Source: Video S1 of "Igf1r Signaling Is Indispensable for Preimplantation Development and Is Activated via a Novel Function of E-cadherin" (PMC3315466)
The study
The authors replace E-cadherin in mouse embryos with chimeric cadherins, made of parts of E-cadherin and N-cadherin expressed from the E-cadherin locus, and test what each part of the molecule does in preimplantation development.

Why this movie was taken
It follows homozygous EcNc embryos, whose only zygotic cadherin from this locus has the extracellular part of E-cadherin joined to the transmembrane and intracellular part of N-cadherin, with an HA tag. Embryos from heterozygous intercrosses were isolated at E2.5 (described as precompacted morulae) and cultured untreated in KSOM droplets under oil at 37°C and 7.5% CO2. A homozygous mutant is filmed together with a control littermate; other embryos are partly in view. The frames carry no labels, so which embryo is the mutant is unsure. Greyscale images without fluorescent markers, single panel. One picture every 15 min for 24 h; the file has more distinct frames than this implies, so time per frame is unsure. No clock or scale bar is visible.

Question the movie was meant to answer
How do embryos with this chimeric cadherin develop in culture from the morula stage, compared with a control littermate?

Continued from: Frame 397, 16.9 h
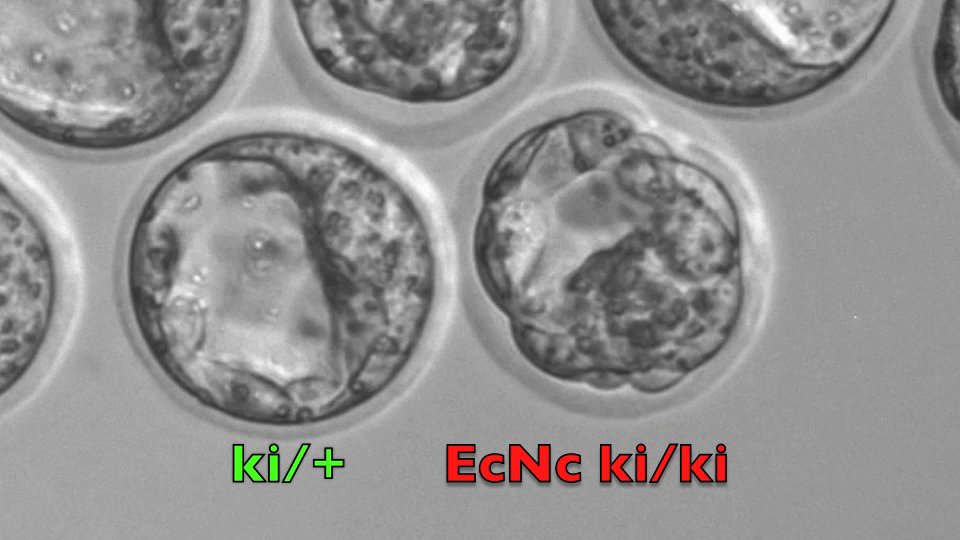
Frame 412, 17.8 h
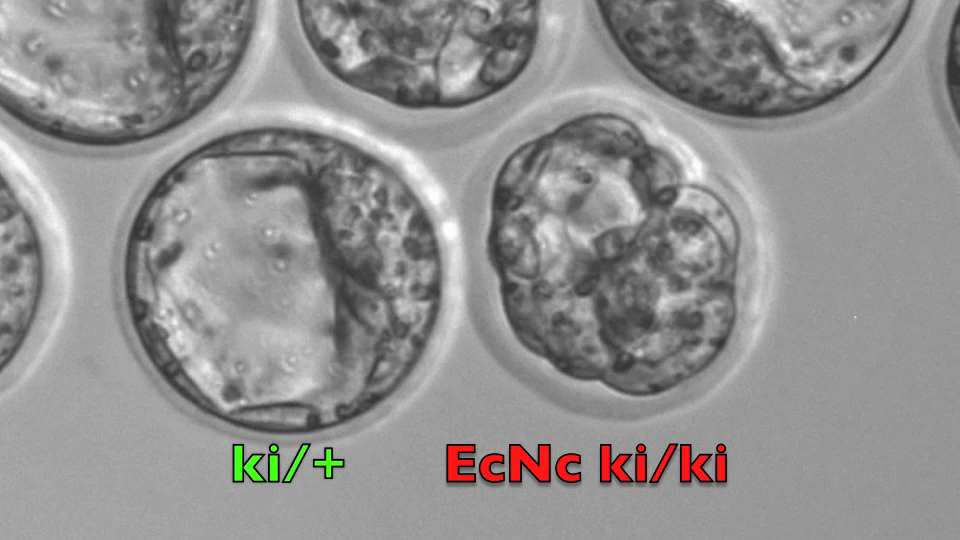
The EcNc homozygote is still deflating, and its outer cells, no longer stretched by fluid pressure, round up around what is left of the cavity. By 17.5 h the cavity has become an angular space with smooth cell profiles pushing in from several sides, and by 17.8 h it is a small clear pocket beside a larger cell mass. This lining by several cells further weakens the single-vacuole idea. On the wall facing the control, one cell thickens at 17.2 h, becomes a nearly spherical bulge by 17.5 h and is drawn back into a smoother contour by 17.8 h. It may be dividing or recoiling, and its return shows that it stays attached. A pale, thin-walled dome stands out on the opposite flank at 17.8 h, either a bleb or trapped fluid. Pumping is evidently not outpacing loss, but later refilling remains possible.

The control widens slightly, and its cavity-side wall thins and smooths, so its trophectoderm still holds pressure around one lumen.

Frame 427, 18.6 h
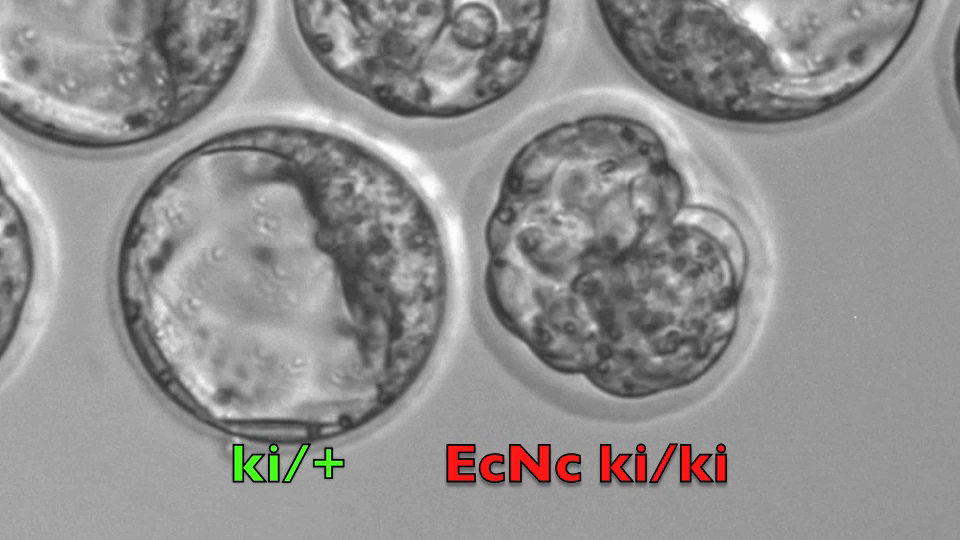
The EcNc homozygote's main cavity breaks down into small clear spaces as rounded cells fill in around it. The angular lumen still seen at 18.1 h is hemmed in by 18.3 h and is only a patchwork of pale profiles by 18.6 h. The embryo's outline hardly shrinks meanwhile, so some fluid may have moved into cells or neighbouring pockets rather than leaking out, although cells shifting through focus could exaggerate the loss. A cluster of tiny refractile vesicles beside the lumen at 18.1–18.5 h becomes part of a rounded profile by 18.6 h, perhaps a vacuolating or fragmenting cell. The thin-walled dome persists near a deepening cleft between two lobes, which favours trapped fluid or a swollen cell over a short-lived bleb. EcNc cells thus stay attached but are not sustaining one lumen.

The control's trophectoderm stretches slightly further around its single blastocoel, and a lens-shaped wall cell flattens. The presumptive inner cell mass stays in place, its edge becoming more uneven.

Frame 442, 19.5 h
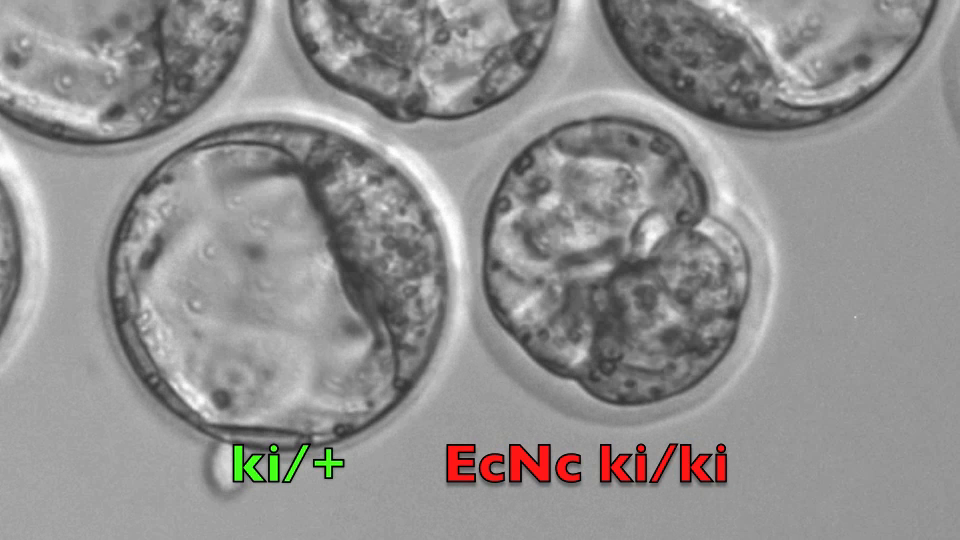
The EcNc homozygote has not rebuilt one lumen, but its cells are spreading again. The scalloped flank facing the control smooths from about 18.9 h and the embryo widens slightly, while clear spaces open around rounded cells in one lobe. A pale, smooth-edged pocket becomes distinct beside the cleft at 19.2 h and persists. Some fluid is probably being retained or redistributed, still in separate compartments. The cleft and its thin-walled dome remain, so the two lobes are adherent but not joined into one smooth epithelium.

The control keeps stretching: its wall cell thins further, and the presumptive inner cell mass presents a smoother, steeper edge to the cavity. A small clear protrusion appears outside the embryo next to this wall at 18.9 h and enlarges by 19.5 h. Its growth at a fixed site suggests trophectoderm or a bleb squeezing through a weak point in the zona, possibly the start of hatching, though drifting debris is not excluded.

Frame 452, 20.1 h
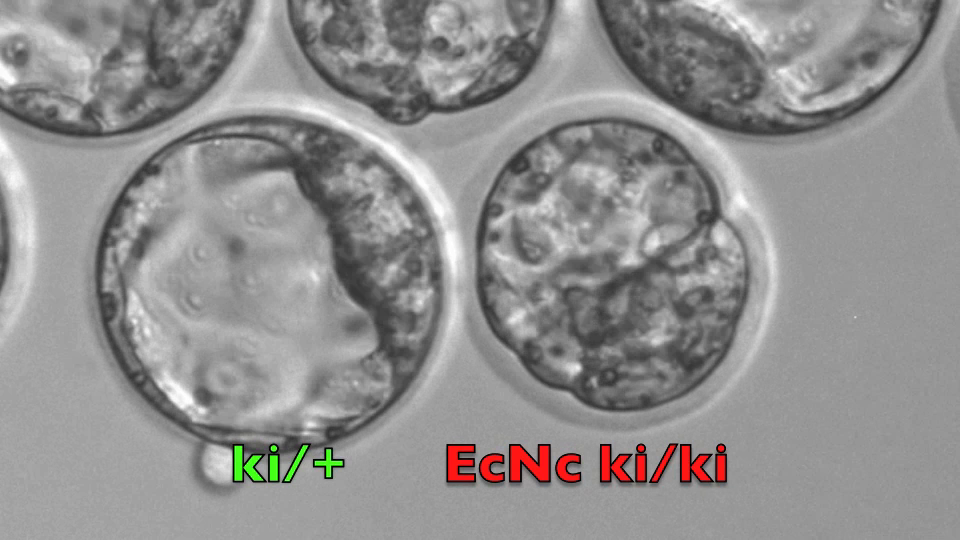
The EcNc homozygote is swelling again, and its cleft closes as it does so. By 20.1 h the deep cleft between its two lobes has narrowed to a thin line between closely apposed cells, giving a rounder outline. Since 19.5 h the embryo has widened by about 4% across its shorter axis, while the distance along the axis through both lobes has not shortened. The lobes are therefore not being pulled towards each other; their flanks probably expand and press together as fluid is retained, with adhesion needed to keep the surfaces apposed. The pale pocket beside the cleft flattens along this interface and the thin-walled dome shrinks, which favours fluid trapped between cells, now squeezed or redistributed. A closed cleft thus does not yet show that the lobes have joined into one epithelium, and no single cavity has reformed.

The control widens by about 2% around its blastocoel, so its trophectoderm remains sealed. The presumptive inner cell mass develops a more scalloped edge, and one cell begins to dome into the cavity at its margin, perhaps rounding up. The outside protrusion moves with the embryo and keeps enlarging, favouring attachment over drifting debris, but clear hatching is not visible.

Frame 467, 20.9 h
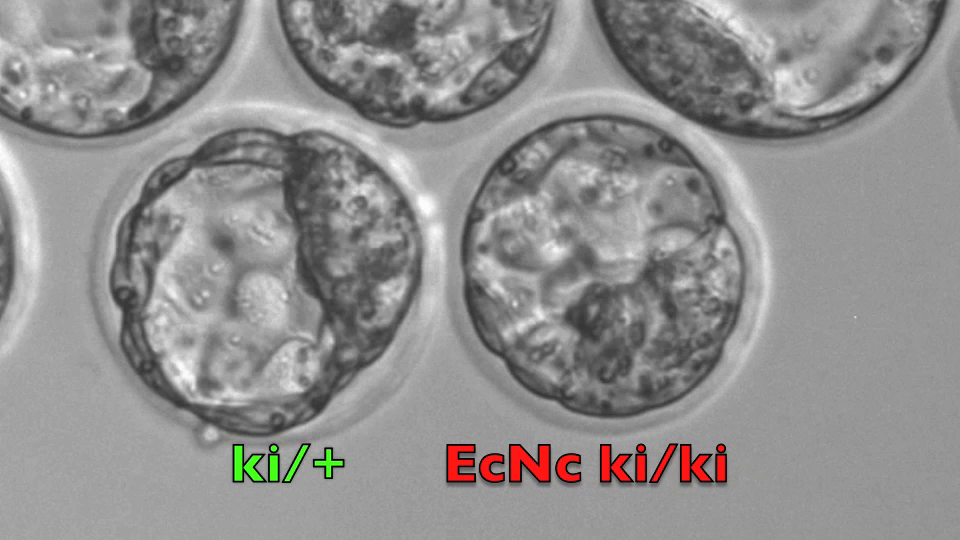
The control's blastocoel collapses again, while the EcNc homozygote is refilling slowly. Until 20.8 h the control's trophectoderm stays stretched against the zona. By 20.9 h, within one picture step, the embryo has lost about an eighth of its diameter, its wall cells have thickened into scallops and the presumptive inner cell mass has become thicker, all fitting a sudden leak and elastic recoil. The cell doming at the edge of that mass rounds up into the cavity, most clearly at 20.6 h, just before the loss; a dividing cell loosening its junctions could be the trigger, but this is a guess. The protrusion outside the zona shrinks to a small bead as pressure falls, which favours a pressure-driven bleb or trophectoderm extension over debris.

The homozygote widens by about 4% and its contour smooths. Clear spaces enlarge in one lobe and the line between the lobes becomes less continuous by 20.9 h, so contacts are probably rearranging and pockets perhaps starting to connect, though no single lumen is evident. This second control collapse further weakens repeated leakage as an EcNc-specific trait; poor organisation around one lumen remains the clearer difference.

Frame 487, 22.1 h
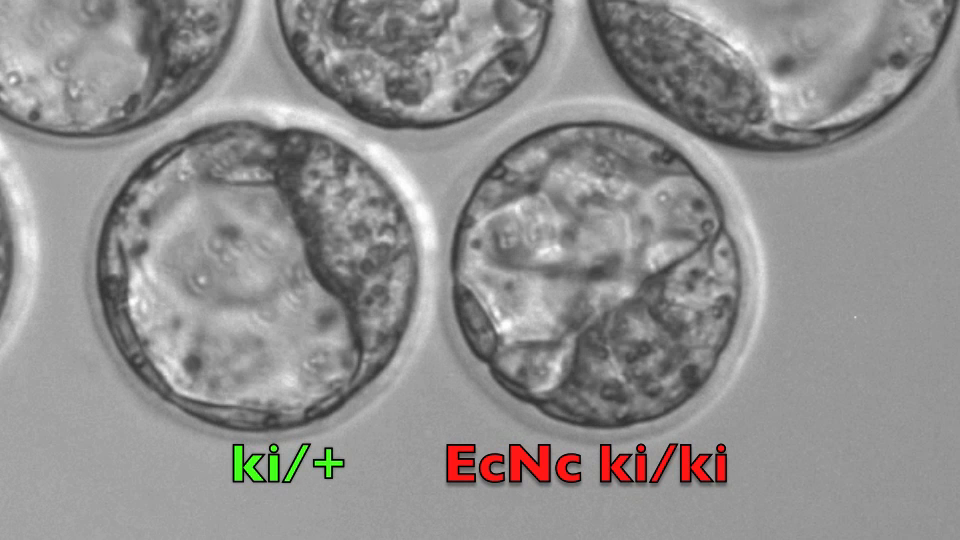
The control has resealed and is refilling, so its second collapse was again transient. From 21.3 h its trophectoderm scallops begin to smooth, and by 22.1 h thinned wall cells lie close to the zona around a wider blastocoel. The rounded cell at the edge of the presumptive inner cell mass is no longer distinct by 21.3 h. It may have flattened after division or moved out of focus, so its role in the leak remains unproven. The bead outside the zona also disappears and does not return as the embryo refills, favouring a retracted bleb over the start of hatching.

The EcNc homozygote is refilling too. Its clear spaces enlarge and partly join into an angular region, while the granular cells gather in the opposite lobe behind a boundary that sharpens from 21.5 h. Its outline becomes smoother, showing that its outer cells still seal. Internal partitions remain, perhaps cells or membranes spanning the fluid, so one open blastocoel is not established. The separation does, however, weaken the earlier view that EcNc cells cannot rebuild a main lumen.

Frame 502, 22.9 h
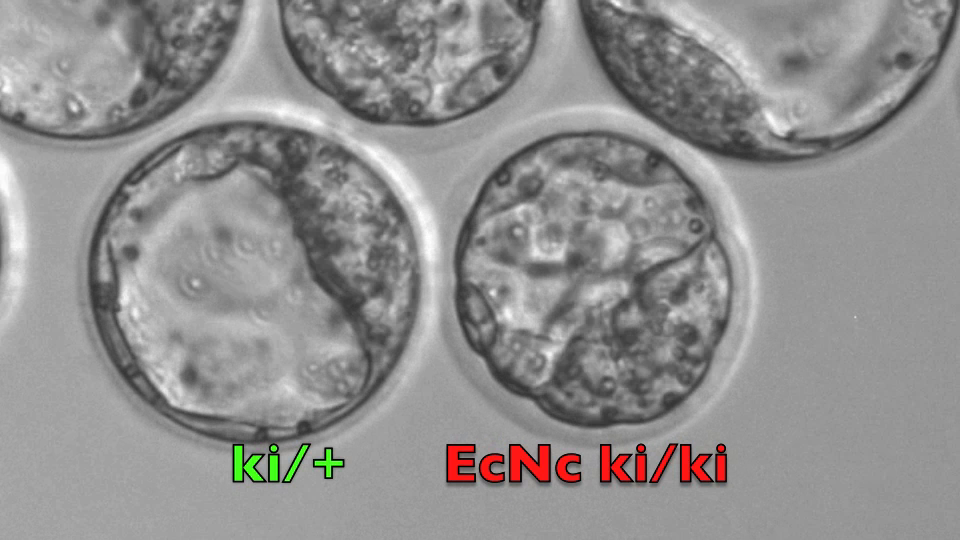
The EcNc homozygote stops refilling and loses some fluid again, while the control keeps inflating. The homozygote narrows by about 4%, mostly between 22.2 and 22.3 h, and the gap beneath its zona widens. Its clear region then becomes more crowded with rounded profiles and partitions, and the granular lobe's boundary turns irregular as its cells bulge inward. A modest leak with relaxation of stretched cells would fit, though cells moving through focus could add to the crowding. The line between the lobes persists near the flank, so the joining of pockets seen earlier has not produced one lasting lumen. This tempers the last note's suggestion that a main lumen was being rebuilt.

The control widens by about 3% and its trophectoderm presses closer to the zona, so its seal holds. From 22.6 h, the lens-shaped cell beside the presumptive inner cell mass changes shape, and by 22.9 h it forms a curved shelf continuous with that mass, perhaps by spreading.

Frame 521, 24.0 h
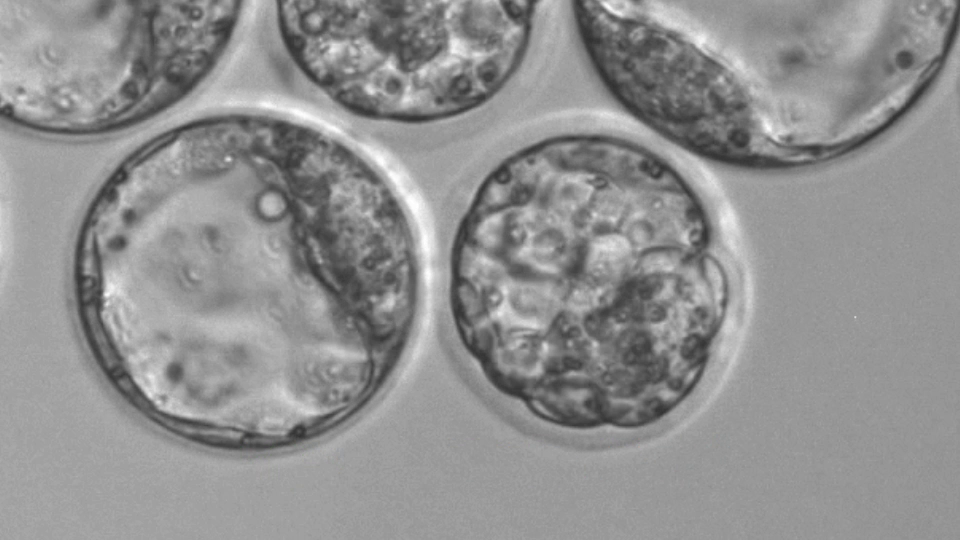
The EcNc homozygote's cleft reopens at its outer end, and its fluid stays divided among pockets. The boundary of its granular lobe sharpens briefly at 23.3-23.4 h. By 23.7 h the line between the lobes has opened into a notch at the flank, with a thin-walled dome beside it, much as in the earlier cleft. By 23.8-24.0 h the granular cells bulge into a scalloped contour and the clear region is crowded with rounded profiles. The embryo's overall width hardly changes, so redistribution of fluid and local cell rounding fit better than a new large leak. The notch returns after the loss of volume at 22.3 h, as the earlier cleft appeared during deflation and closed during swelling. Internal pressure may therefore hold the lobes together more than any change in EcNc adhesion does, although contacts that fail to stabilise one epithelium would also fit.

The control widens by about 3%, so its trophectoderm still holds pressure. The curved shelf beside its presumptive inner cell mass flattens by 23.8 h. A smooth, clear sphere appears there at about 23.6 h and persists, probably a bleb or shed vesicle; its origin is not visible.

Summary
Adhesion, sealing junctions and fluid pumping together turn a mouse morula into a blastocyst. Both labelled embryos begin partly compacted, and their blastomeres repeatedly round out and flatten back, probably during divisions (0–9 h). The control opens a blastocoel at 9.4–11.0 h. Its outer cells, the presumptive trophectoderm, stretch around this single lumen while the remaining cells gather at one side as a presumptive inner cell mass. It loses about 10% of its diameter at 14.7 h and 12% at 20.9 h, each within one picture step, but reseals and refills each time.

The EcNc homozygote compacts substantially by 9.1 h, bounds off a first compartment at 9.6–10 h and inflates it by 12.4 h, with further pockets from 12.7 h. It loses volume from 15.3 h, has a large cavity again at 16.1 h, and deflates from 16.9 h into scattered pockets by 18.6 h. It then swells by about 10% in diameter up to 22.2 h, closing its cleft, but shrinks by about 4% from 22.3 h and the cleft reopens by 23.7 h. The picture is enlarged by roughly 15% at 16.1 h, probably with unrecorded time, and each picture is held for about five frames, so rates are only approximate.

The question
Partly answered. This EcNc homozygote adheres, compacts and accumulates fluid, so it does not simply arrest as a morula (12.4 h, 16.1 h). Unlike its heterozygous littermate, it does not maintain one smooth outer epithelium around one blastocoel: at 16.0 h it is notched with separate clear areas, at 19.5 h two-lobed, and at 24.0 h smaller, scalloped and crowded with pockets, beside an expanded control. Collapse alone does not distinguish them, because the control collapsed twice, and the control in the companion NcEc film also collapses and refills. In that film the homozygote with the reverse chimera opens no large cavity and its outer cells round up and separate, so EcNc appears to support more of blastocyst formation than NcEc does. With one homozygote of each kind on film, consistency is unknown, and without markers the films cannot establish trophectoderm identity, residual maternal E-cadherin, or which part of the N-cadherin half is responsible.

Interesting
1. The homozygote's main lumen breaks up at 18.1–18.6 h with little shrinkage of the embryo. Fluid may move into cells or neighbouring pockets rather than leak out. Confidence is low to moderate, since focus matters. Three-dimensional imaging with a membrane marker and a fluorescent dextran in the lumen would test this.

2. The homozygote's cleft closes while the embryo swells (20.1 h), without the lobes moving closer, and reopens after it loses volume (23.7 h). Pressure may hide a junction between lobes that is never fully built. The link with volume is fairly certain, the cause speculative. Imaging HA-tagged EcNc, ZO-1 and myosin while deflating and reinflating several embryos by micropipette could test it.

3. The control's protrusion outside the zona grows by 19.5 h, shrinks at its second collapse and does not return on refilling. It may be a pressure-driven bleb through a weak point in the zona rather than early hatching. Confidence is moderate. Membrane labelling while deflating and reinflating the cavity by micropipette would test it.

